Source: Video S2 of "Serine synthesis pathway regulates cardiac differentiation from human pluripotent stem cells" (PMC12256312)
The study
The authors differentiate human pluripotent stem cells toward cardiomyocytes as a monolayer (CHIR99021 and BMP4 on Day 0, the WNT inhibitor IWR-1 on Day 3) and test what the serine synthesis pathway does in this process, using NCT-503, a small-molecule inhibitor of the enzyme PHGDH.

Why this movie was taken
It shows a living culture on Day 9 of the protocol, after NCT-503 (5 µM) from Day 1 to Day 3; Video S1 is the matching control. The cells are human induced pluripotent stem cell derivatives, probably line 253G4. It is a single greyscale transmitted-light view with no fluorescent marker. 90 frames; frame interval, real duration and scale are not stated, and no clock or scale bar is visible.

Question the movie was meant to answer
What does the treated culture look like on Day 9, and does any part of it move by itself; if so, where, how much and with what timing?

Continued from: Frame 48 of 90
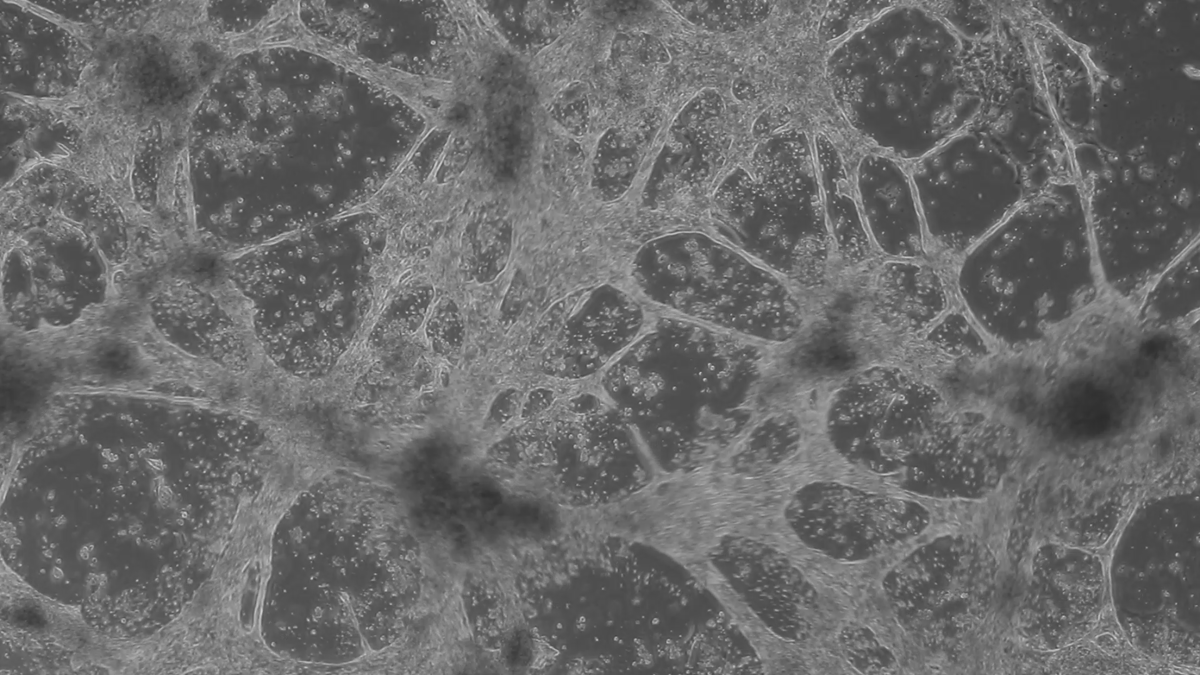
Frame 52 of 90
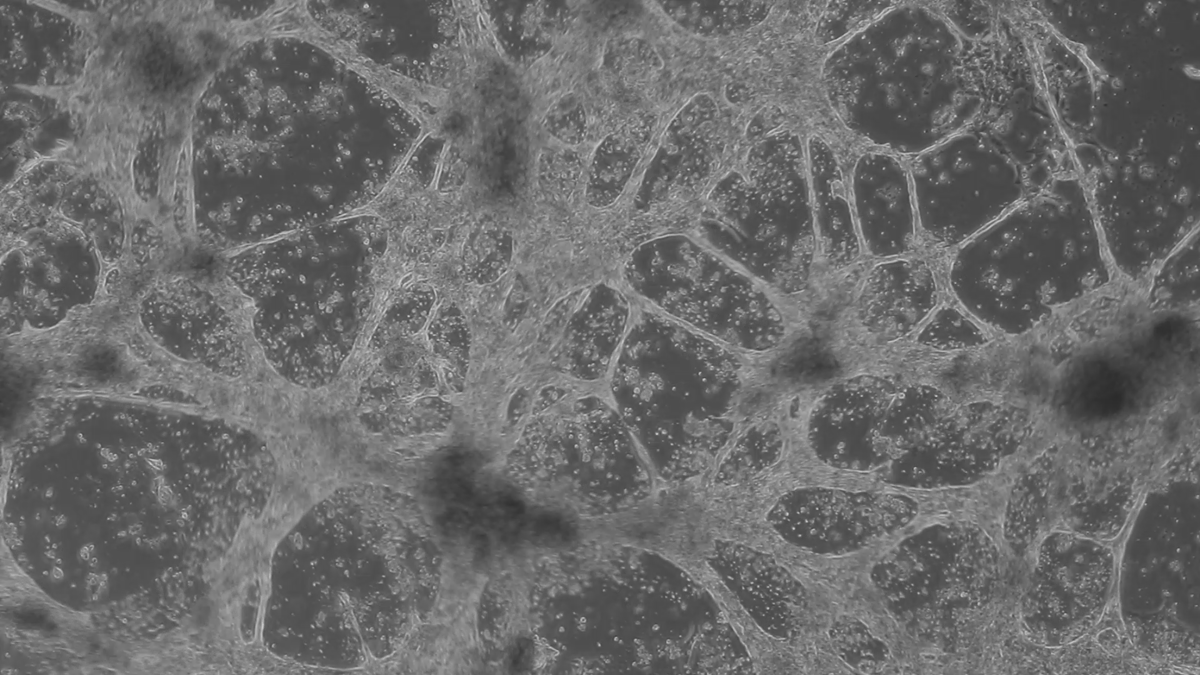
The third contraction of the lower central region is passing from the mound into the junction and band. The mound hardly compacts further, while the junction shortens by about an eighth and the near part of the band by slightly more. The band's near end stops and begins to turn back and its cells lose much of their streaking, while tissue at the gap's far end is still towed inward. The gap therefore stops lengthening, as expected once shortening reaches the band itself instead of only hauling it from the mound's side.

The outer far-side mound moves outward fastest just as the band halts, then slows. That mismatch strengthens the case for a separate contractile source beyond it; the band below it is stretched and its closed slit reopens. The small opposite-side mounds also move farther out, their bridge to the lower mound stretches, and the upper mound is drawn downward, as in earlier beats.

The cord's faded upper part is traceable again while the band is still inward, so it did not break. The lower mound has not yet begun to spread.

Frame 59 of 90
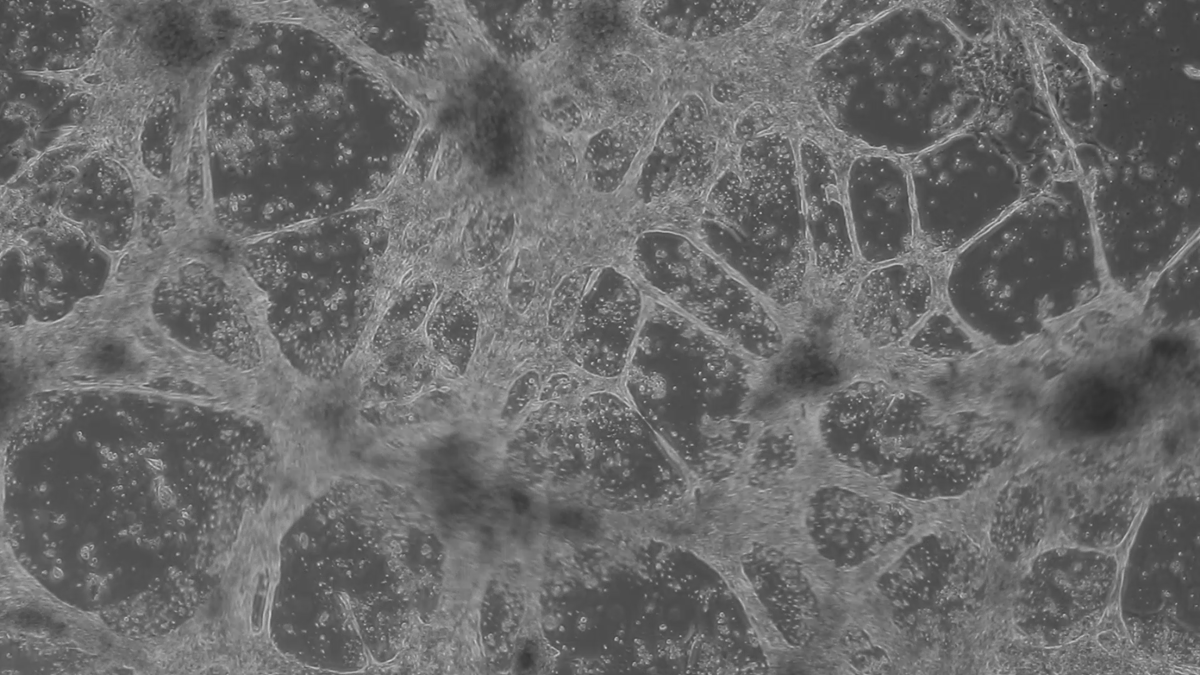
The lower central mound is releasing its third contraction as shortening moves through the band. The mound's packed cells loosen into paler lobes, lengthening it by about a fifth, while the band creeps outward at first, then accelerates, and the gap ahead of it rounds up. The band becomes shorter during this movement, as does the tissue beyond it, so contraction ahead of the mound again helps carry the band away. All three releases have come 20-odd frames apart, so the beat now looks regular on the relaxing side too. This fits a steady source whose calcium rises clear with each cycle, although no calcium was imaged.

The attached cord lengthens and thins but remains continuous, so it again behaves as a passive tether.

Relaxation overlaps with shortening elsewhere. The upper mound condenses into a darker mass, and the opposite-side mounds move inward. The lower central mound slides toward them as their bridge darkens, while the band leaves in the other direction. The released mound is therefore probably drawn out from both sides, as well as recoiling. Across the far-side gap, the two ends begin to approach each other, suggesting that contraction there is just starting; the mounds themselves remain well apart.

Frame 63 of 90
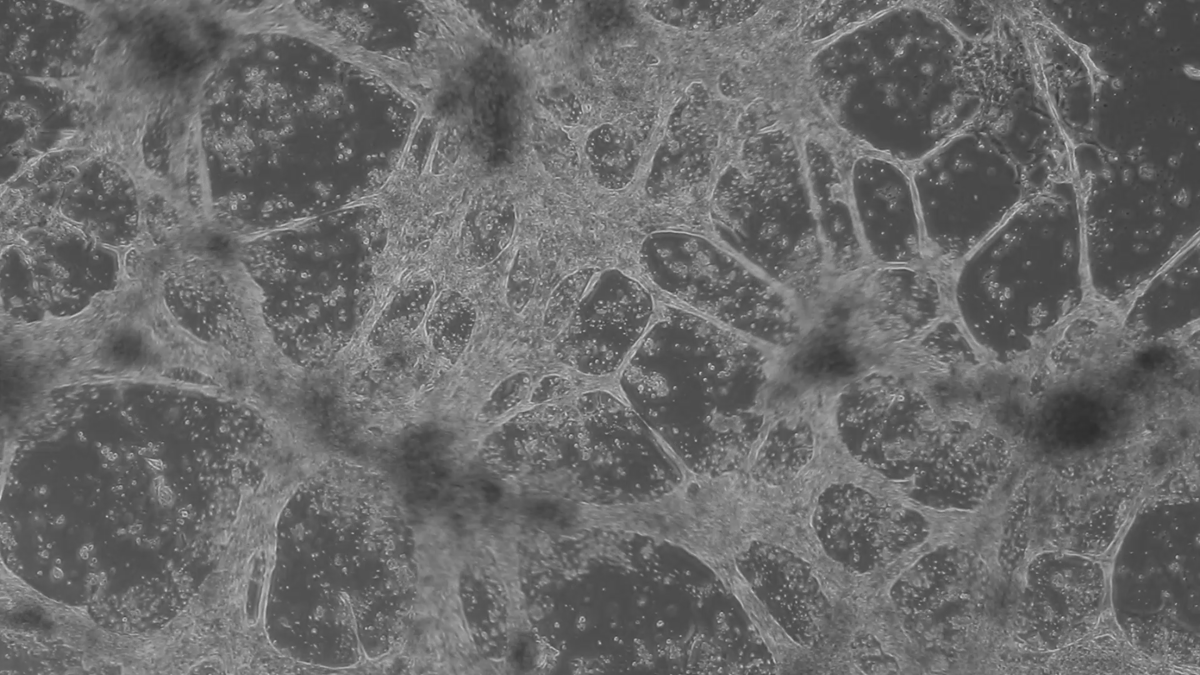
The far-side region is making its third visible contraction, confirming the start suggested in the last note. The inner far-side mound moves outward while the outer mound moves inward and compacts. Tissue bunches and darkens between them, and the small oval gap below narrows toward a slit. Cords anchored on either side lean toward this middle, so the two mounds are drawn to a focus between them, as expected if cardiomyocytes in the bridging tissue shorten and tow their surroundings.

The lower central band meanwhile finishes its outward slide: its cells sharpen and its attached cord stops lengthening. On the opposite side, the small mounds move inward and the lower central mound keeps shifting toward them. Regional closing has now recurred twice at about 20-frame spacing, still following lower central contraction. An offset kept through three cycles makes unrelated rhythms less likely, and conduction delay or entrained pacemakers more so.

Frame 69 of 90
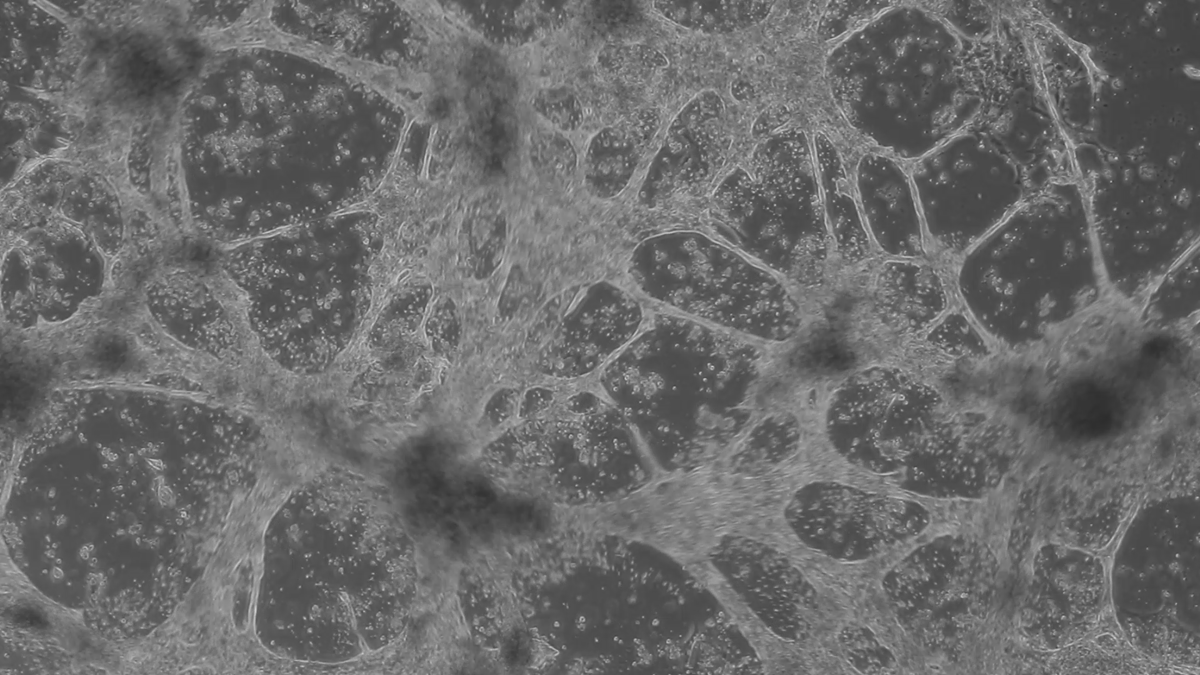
The lower central region is starting a fourth contraction, in the same order as before. The mound first packs its lobes into one dark mass, while the band has barely moved. The band then accelerates inward, stretched slightly with its cells streaking lengthwise, and the gap ahead flattens into an ellipse. The start again comes about 20 frames after the last one. Three similar intervals make a steady source of excitation the best reading, with stable excitation-contraction coupling from beat to beat. The bridge toward the opposite-side mounds was again shortest at about frame 64, before the mound, so the source lies in or beyond that bridge rather than in the band.

The central sheet above also slants and streaks toward the mound, and its stretch nearest the mound becomes about a tenth shorter. Its cells are therefore probably contracting too, so the beat spreads along more than one arm. The upper mound pales and elongates.

The opposite-side mounds slide outward and their bridge pales, so that site is probably relaxing as its neighbour shortens. The band's attached cord shortens passively. The band is still moving inward, so the beat has not peaked.

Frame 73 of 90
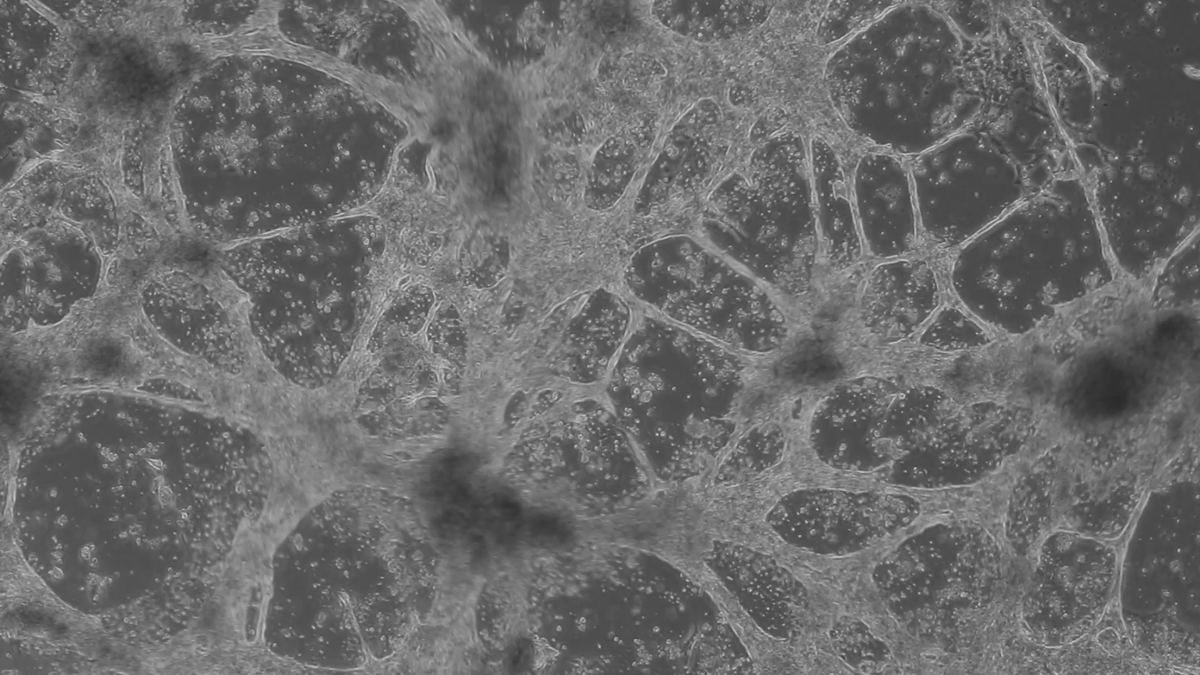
The fourth contraction of the lower central region is passing into the junction and band, about 20 frames after the third reached this stage. The mound is already compact; the junction and the near part of the band each shorten by about a sixth, and darken. The band's near end stops and starts to turn back, and its cells lose much of their streaking. The gap ahead lengthens early, then hardly further as its far end catches up, because the band is now shortening itself while towed tissue follows.

The far-side region is being stretched. Its inner mound moves toward the centre while the outer mound moves away, lengthening the gap between their bands, and the slit below reopens. Because the outer mound moves against the central pull, contractile tissue beyond it remains the likely source.

The upper mound streaks as it slides downward, and the bands above it lengthen, as expected if the central sheet is hauling it. Four similar beats show no obvious weakening, so cells here can sustain repeated excitation and shortening. The mound has not yet begun to spread.

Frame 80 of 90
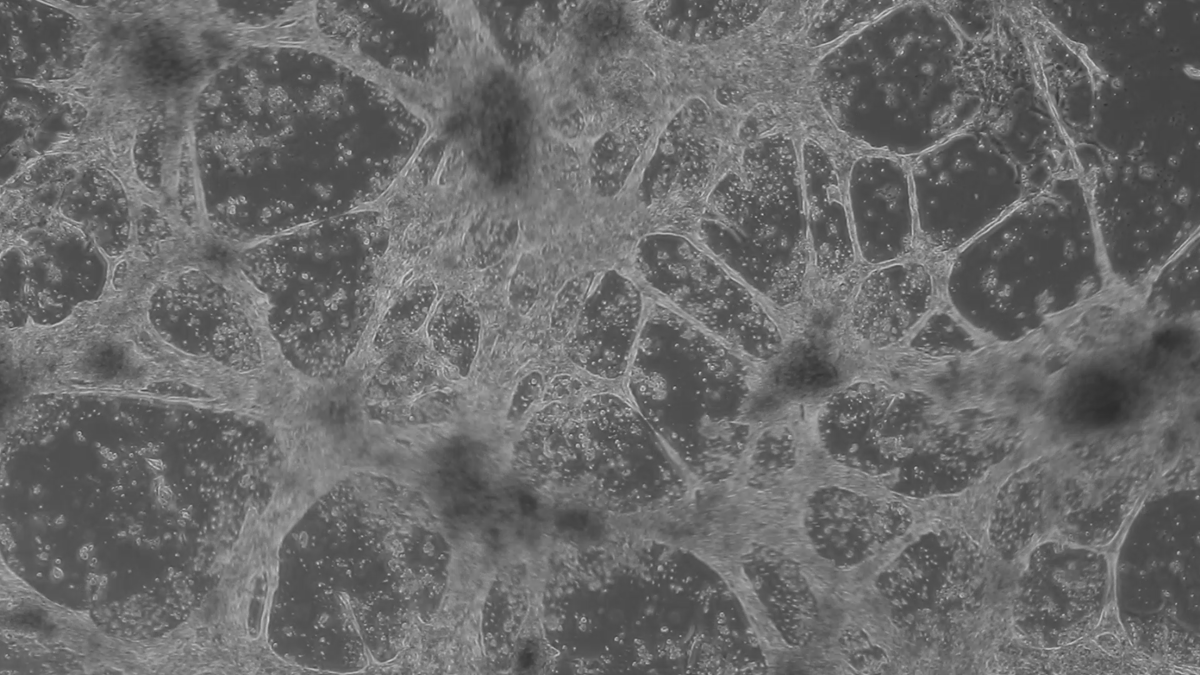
The lower central mound is releasing its fourth contraction while the band shortens. The mound's bunched cells separate into three lobes, and the band hardly moves at first, then slides outward quickly and begins to slow, while the flattened gap ahead rounds up. The band shortens by about an eighth on the way, and tissue beyond it shortens too, so the beat is again travelling outward through it. Comparable stages have now come about 21 frames apart three times running, so the mound's relaxation is as regular as its contraction. That steadiness suggests calcium is cleared promptly enough each cycle for the tissue to re-lengthen, although no calcium was imaged.

The attached cord lengthens and thins, and its far anchor is dragged the same way by a shorter distance. The cord therefore both stretches and passes some of the load into the neighbouring mesh.

The other regions keep their order. The opposite-side mounds move inward and the bridge toward the lower mound darkens, while the upper mound condenses. The far-side mounds have begun to approach each other, probably as the same wave of shortening reaches the tissue between them.

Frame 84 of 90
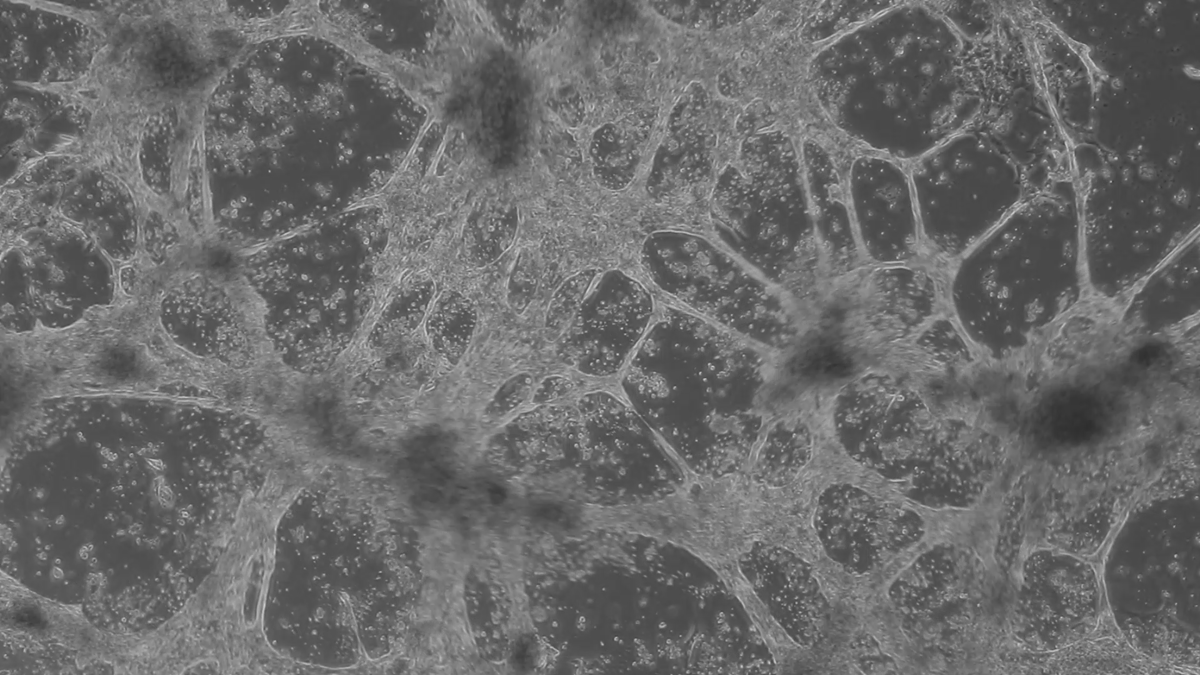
The far-side region is making its fourth visible contraction, again about 20 frames after the last and again as the lower central band finishes its outward slide. The outer mound travels quickly inward throughout and slows only near the end, while the inner mound moves out to meet it. The small oval gap below closes toward a slit, and both ends of the larger gap beside it come in. The tissue bridging the mounds shortens by about 15% and gathers into puckers pointing into it, and cords from above swing toward the same place. Cardiomyocytes in this bridge are therefore the likely source of force, with the heavy mounds at least partly its load.

The lower central band sharpens as it slows, while the mound still slides toward the opposite-side mounds. Four cycles have kept this offset. With the shortening stepping through mound, junction and band to reach the bridge each time, the sites probably share one conducted wave, although pacemakers that entrain one another remain possible. Cells still streak, so closing may continue.

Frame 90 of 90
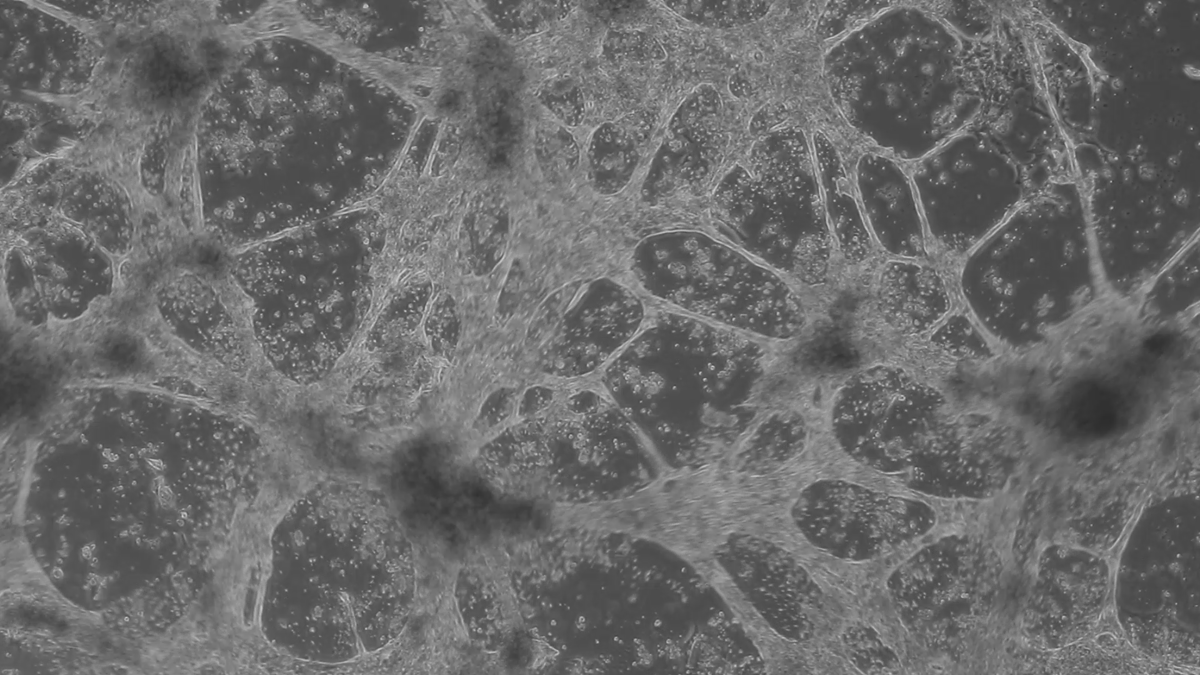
The lower central region has begun a fifth contraction, again in the same order. The mound gathers its lobes into a compact mass before the band moves much; the band then accelerates inward, stretched by about an eighth with its cells streaking lengthwise, and the gap ahead is drawn into an ellipse. The movie reached this stage in the fourth beat about 21 frames ago, so the rhythm stays regular to the end. The source is steady and probably lies in or beyond the bridge toward the opposite-side mounds, which shortens before the mound each time.

The far-side closing ends almost as this beat starts. The outer mound pauses, then speeds outward with its surrounding tissue streaking, opposite to the band, which again points to a contractile source beyond it. The upper mound pales, and so does the bridge on the opposite side.

NCT-503-treated tissue can therefore sustain regular contraction that passes across the network on Day 9, with some part of it moving at every moment. Its actual rate is unknown, and this movie alone cannot show a change in rate, strength or layout.

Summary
The treated culture works as a mechanically linked network, almost certainly containing cardiomyocytes, and a wave of shortening crosses it about every 21 frames. Excitation probably raises calcium, actomyosin shortens the cells, and relaxation follows as calcium is cleared; none of these signals was imaged. In each beat the bridge between the opposite-side mounds and the lower central mound shortens first (about frames 1–2, then 22, 43 and 64). The lower mound follows, then its junction with the broad band about 10 frames after the bridge, the band about 13, and the bridge between the far-side mounds about 20, as the next beat is starting. Shortening also climbs the central sheet to the upper mound. This order repeats in all four beats, with no obvious weakening, and a fifth begins by frame 90.

While the mound shortens, the band is towed inward and stretched (frames 26, 48, 69, 90). When the band slides back out (frames 16, 37, 59, 80) the mound is relaxing but the band is itself shortening; then the far side closes (frames 20, 41, 63, 84). Local lengths change by roughly 15–25%. Narrow cords mostly deform passively. The layout survived every cycle, so these are reversible beats rather than remodelling.

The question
The movie answers the descriptive question clearly. On Day 9 the treated culture is an open network of bands, cords and thick mounds around debris-strewn gaps (frame 1), and most of it moves spontaneously and regularly, some part at every moment. Movement is largest along the lower central mound and band and around the outer far-side mound; some cords and debris barely move. Beats per minute and distances cannot be given without time and scale.

The companion movie, taken to be the vehicle control, also beats regularly, about every 31 of its frames, with a delay along its ridges. It is a nearly closed sheet in which about a quarter of the field moves appreciably, against more than four fifths here, and the larger excursions are about half as big in the image. These are one field each, and matching scale and frame interval are not stated, so a drug effect on rate, strength or layout is not shown.

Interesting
1. A beat takes about one full period to cross from the opposite-side bridge to the far-side bridge. A steady pacemaker with slow conduction would do this; so would a wave circulating around the gaps (re-entry). In closed loops of human iPSC cardiomyocytes such waves arise spontaneously and raise the rate from about 32 to about 220 beats per minute (PMC10850789). I am fairly confident of the graded order and unsure of the cause; stretch also shifts mechanical timing. Voltage mapping of a wider field with contraction blocked, then cutting one bridge, would decide: re-entry should stop if its loop is cut, whereas tissue on the pacemaker's side should keep its rate.

2. The open layout could reflect cell loss, poor adhesion or condensation. In other cultures, epicardial-like cells gather cardiomyocytes into connected aggregates without obvious extra death (PMC8370973). Staining for WT1, cardiac troponin T and cleaved caspase-3 in replicate wells would test this. NCT-503 also alters glucose-carbon flow without PHGDH (PMC8253182), so PHGDH knockdown and serine rescue would be needed to blame the pathway.

3. Cords lengthen when neighbouring bands pull away and shorten when they return, which suggests passive, perhaps non-myocyte or matrix-rich, tethers that could still carry excitation. I am fairly confident of passive loading and unsure of composition. Staining for cardiac troponin T, vimentin, collagen and connexin 43, and laser-cutting a cord, would show composition, tension and coupling.

